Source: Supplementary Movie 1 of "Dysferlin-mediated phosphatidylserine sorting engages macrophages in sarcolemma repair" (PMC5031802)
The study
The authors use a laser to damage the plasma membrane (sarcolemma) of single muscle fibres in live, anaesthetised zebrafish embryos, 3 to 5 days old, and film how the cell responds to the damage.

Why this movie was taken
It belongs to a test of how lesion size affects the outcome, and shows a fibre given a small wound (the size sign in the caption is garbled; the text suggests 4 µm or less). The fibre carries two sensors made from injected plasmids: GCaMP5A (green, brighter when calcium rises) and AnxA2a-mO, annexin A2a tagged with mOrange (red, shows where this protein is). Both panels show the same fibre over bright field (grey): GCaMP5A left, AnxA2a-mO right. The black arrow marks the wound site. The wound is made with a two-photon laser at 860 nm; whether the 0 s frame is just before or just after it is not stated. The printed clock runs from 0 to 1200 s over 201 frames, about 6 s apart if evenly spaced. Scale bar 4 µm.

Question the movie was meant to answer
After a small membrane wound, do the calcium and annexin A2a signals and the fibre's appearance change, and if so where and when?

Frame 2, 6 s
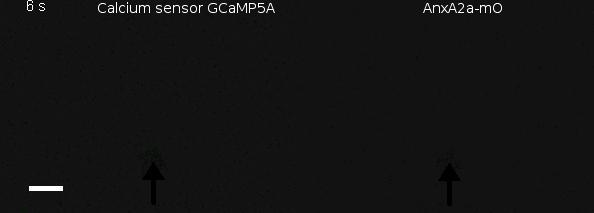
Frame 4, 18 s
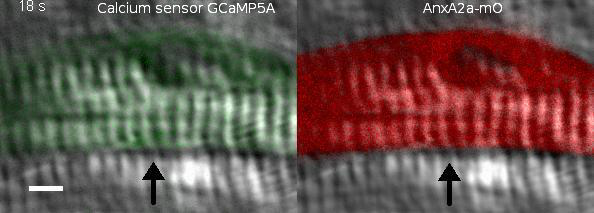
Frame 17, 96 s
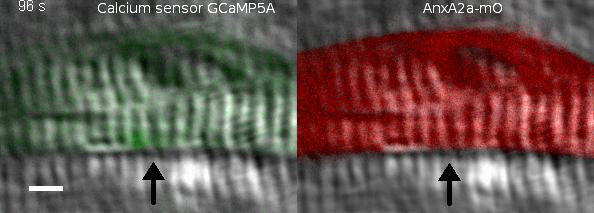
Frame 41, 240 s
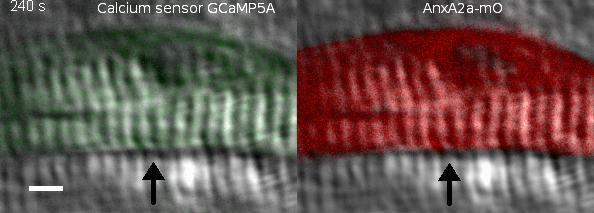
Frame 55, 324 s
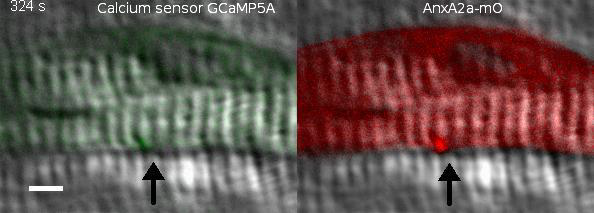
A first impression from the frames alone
Annexin A2a becomes visible only as the first local calcium signal collapses. Seen: GCaMP5A is focal from 18-24 s and strongest near 168 s, with no AnxA2a-mO focus. A faint annexin patch appears at about 204-216 s, when GCaMP5A is nearly back to baseline, and is a clear spot by 270-306 s. Established: annexin A2 binds acidic lipids in response to calcium, so it would be expected during the calcium peak. Inference: calcium is not the limiting step here. Binding sites such as delivered membrane, exposed phosphatidylserine or a partner protein may arrive only when the leak closes, so in this small wound annexin may mark a later consolidation step and not the first seal. An early pool hidden by the bright cytoplasm is possible.

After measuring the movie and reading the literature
Annexin patch grows as wound calcium falls
In one muscle fibre given a small laser wound, calcium stayed high at the wound for about two and a half minutes with no detectable build-up of annexin A2a, which began only as the calcium signal was dropping: an unusually late example of a slow arrival the authors already report.

What cannot be tested comes first. There is no dye for closure, no lipid sensor alongside calcium, and no second small wound. The one other movie with both sensors, a large wound, goes against the order: annexin and calcium are both up at 6 s. The claim therefore covers 1 of 1 small-wound fibre and no wider group.

In that fibre the observation is real. Methods state that frame 1 is undamaged and frames 2-3 are the laser scans. GCaMP5A is focal by 18-24 s and holds a plateau, not a peak at 168 s. It begins to fall at 161 s (148-174) and is half-way down at 183 s. Through the plateau the AnxA2a-mO wound-to-flank ratio is 0.94-1.02, within the spread of 31 control boxes. It then rises to 1.09, 1.21, 1.34 and 1.74 between about 190 and 290 s. Onset is 163-197 s depending on the box, so annexin begins during the calcium fall, not after it. A delayed onset fits better than any gradual rise tried in 3 of 3 boxes. Against this, a weak upward trend exists before 160 s (2.1-2.7 SE), and an early pool below about 20-30% of the 300 s patch could hide. Focus change is unlikely but a small axial shift is not excluded.

The interpretation is partly supported. Raised calcium, as GCaMP5A reports it, was not enough for detectable accumulation here. That binding sites arrive when the leak closes is untested. In other fibres the PS reporter rises at once while mean AnxA2a is flat to about 60 s, so late PS is not the obvious reason. Movie 5 has weak annexin by 18-24 s. Delay is therefore variable and may depend on wound size or calcium dose. I favour slow build-up of the patch, with low calcium dose a close rival.

The source paper has much of this: calcium first, then a patch; this same fibre at 60 s with calcium and no annexin focus; AnxA2a slower than PS. The authors restate the lateness. In human myotubes ANXA2 is also last, within about a minute; myoblast work sees it within seconds. What is left as new is the paired timing in one fibre. Late green in the patch mixes GCaMP with possible bleed-through and should not be read as calcium alone.

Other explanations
(1) Low calcium dose or small wound: a small leak recruits annexin slowly, crossing the detection limit late. For: the large-wound fibre has annexin by 6 s; weak early upward trend of 0.02-0.036 per min; an early pool below about 20-30% of the 300 s patch could hide. Against: delayed onset beats gradual rises, though only by 6-7 AICc in two of three boxes. Probability 0.32.
(2) Closure gates annexin A2a, a post-seal consolidation step (first reader). For: the calcium fall begins at 161 s, before annexin onset in 4 of 4 boxes, clearly so in the two larger ones; a bright-field line beside the wound grows to 120 s and fades by about 216 s. Against: one fibre; no closure marker; annexin is early in Movie 2 and weakly by 18-24 s in Movie 5. Probability 0.12.
(3) Annexin A2a accumulation closes the leak. For: AnxA2 loss impairs repair in cultured muscle; small-box onset intervals overlap the start of the fall. Against: calcium starts falling before annexin is detectable. Probability 0.05.
(4) Focus or motion reveals an existing patch. For: slow dimming of both channels, 1-3 px rim movement. Against: both foci share a place (x 135-142), the neighbour stays in register, growth is smooth for 2 min. Probability 0.06.
Laser bleaching can hide a few per cent at 18-48 s only.

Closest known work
Nearest: PMC5031802 (source, opened): same fibre and sensors; late AnxA2a and the order 'transient calcium, then patch' are reported. Left as new: only the paired timing in this one fibre.
PMC10831942 (passages opened): same group; Dysf and AnxA6 start within 30 s, 'Annexin2a arrived more slowly'; AnxA2a accumulation reduced in cavin1a mutants with a normal PS sensor. No paired calcium trace in the passages read.
PMC8877144 (opened): human myotubes; ANXA2 is last in the order A1, A5/A6, A4, A2, the inverse of calcium sensitivity in ionophore. Same lateness, but all within about 1 min.
PMC7565960 (passages opened): AnxA2 accumulates within seconds of injury and needs calcium, cholesterol and Src. Differs in speed; agrees that calcium is not the only requirement.
Abstracts only: PMC5696365, PMC7409186, PMC9431694 (annexins A4, A6). Roostalu and Strähle 2012 was not retrieved.

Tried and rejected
Focus drift and motion (unlikely, not fully excluded); repeated frames (none); saturation (few saturated red pixels, roughly constant); early annexin hidden in cytoplasm (large pool unlikely, small pool not excluded); gradual rise instead of delayed onset (fits worse in 3 of 3 boxes, but a weak early trend remains); 168 s as a calcium peak (rejected: plateau); later green as pure bleed-through (rejected: green/red excess ratio varies from 0.19 to 0.50); later green as calcium alone (not safe).

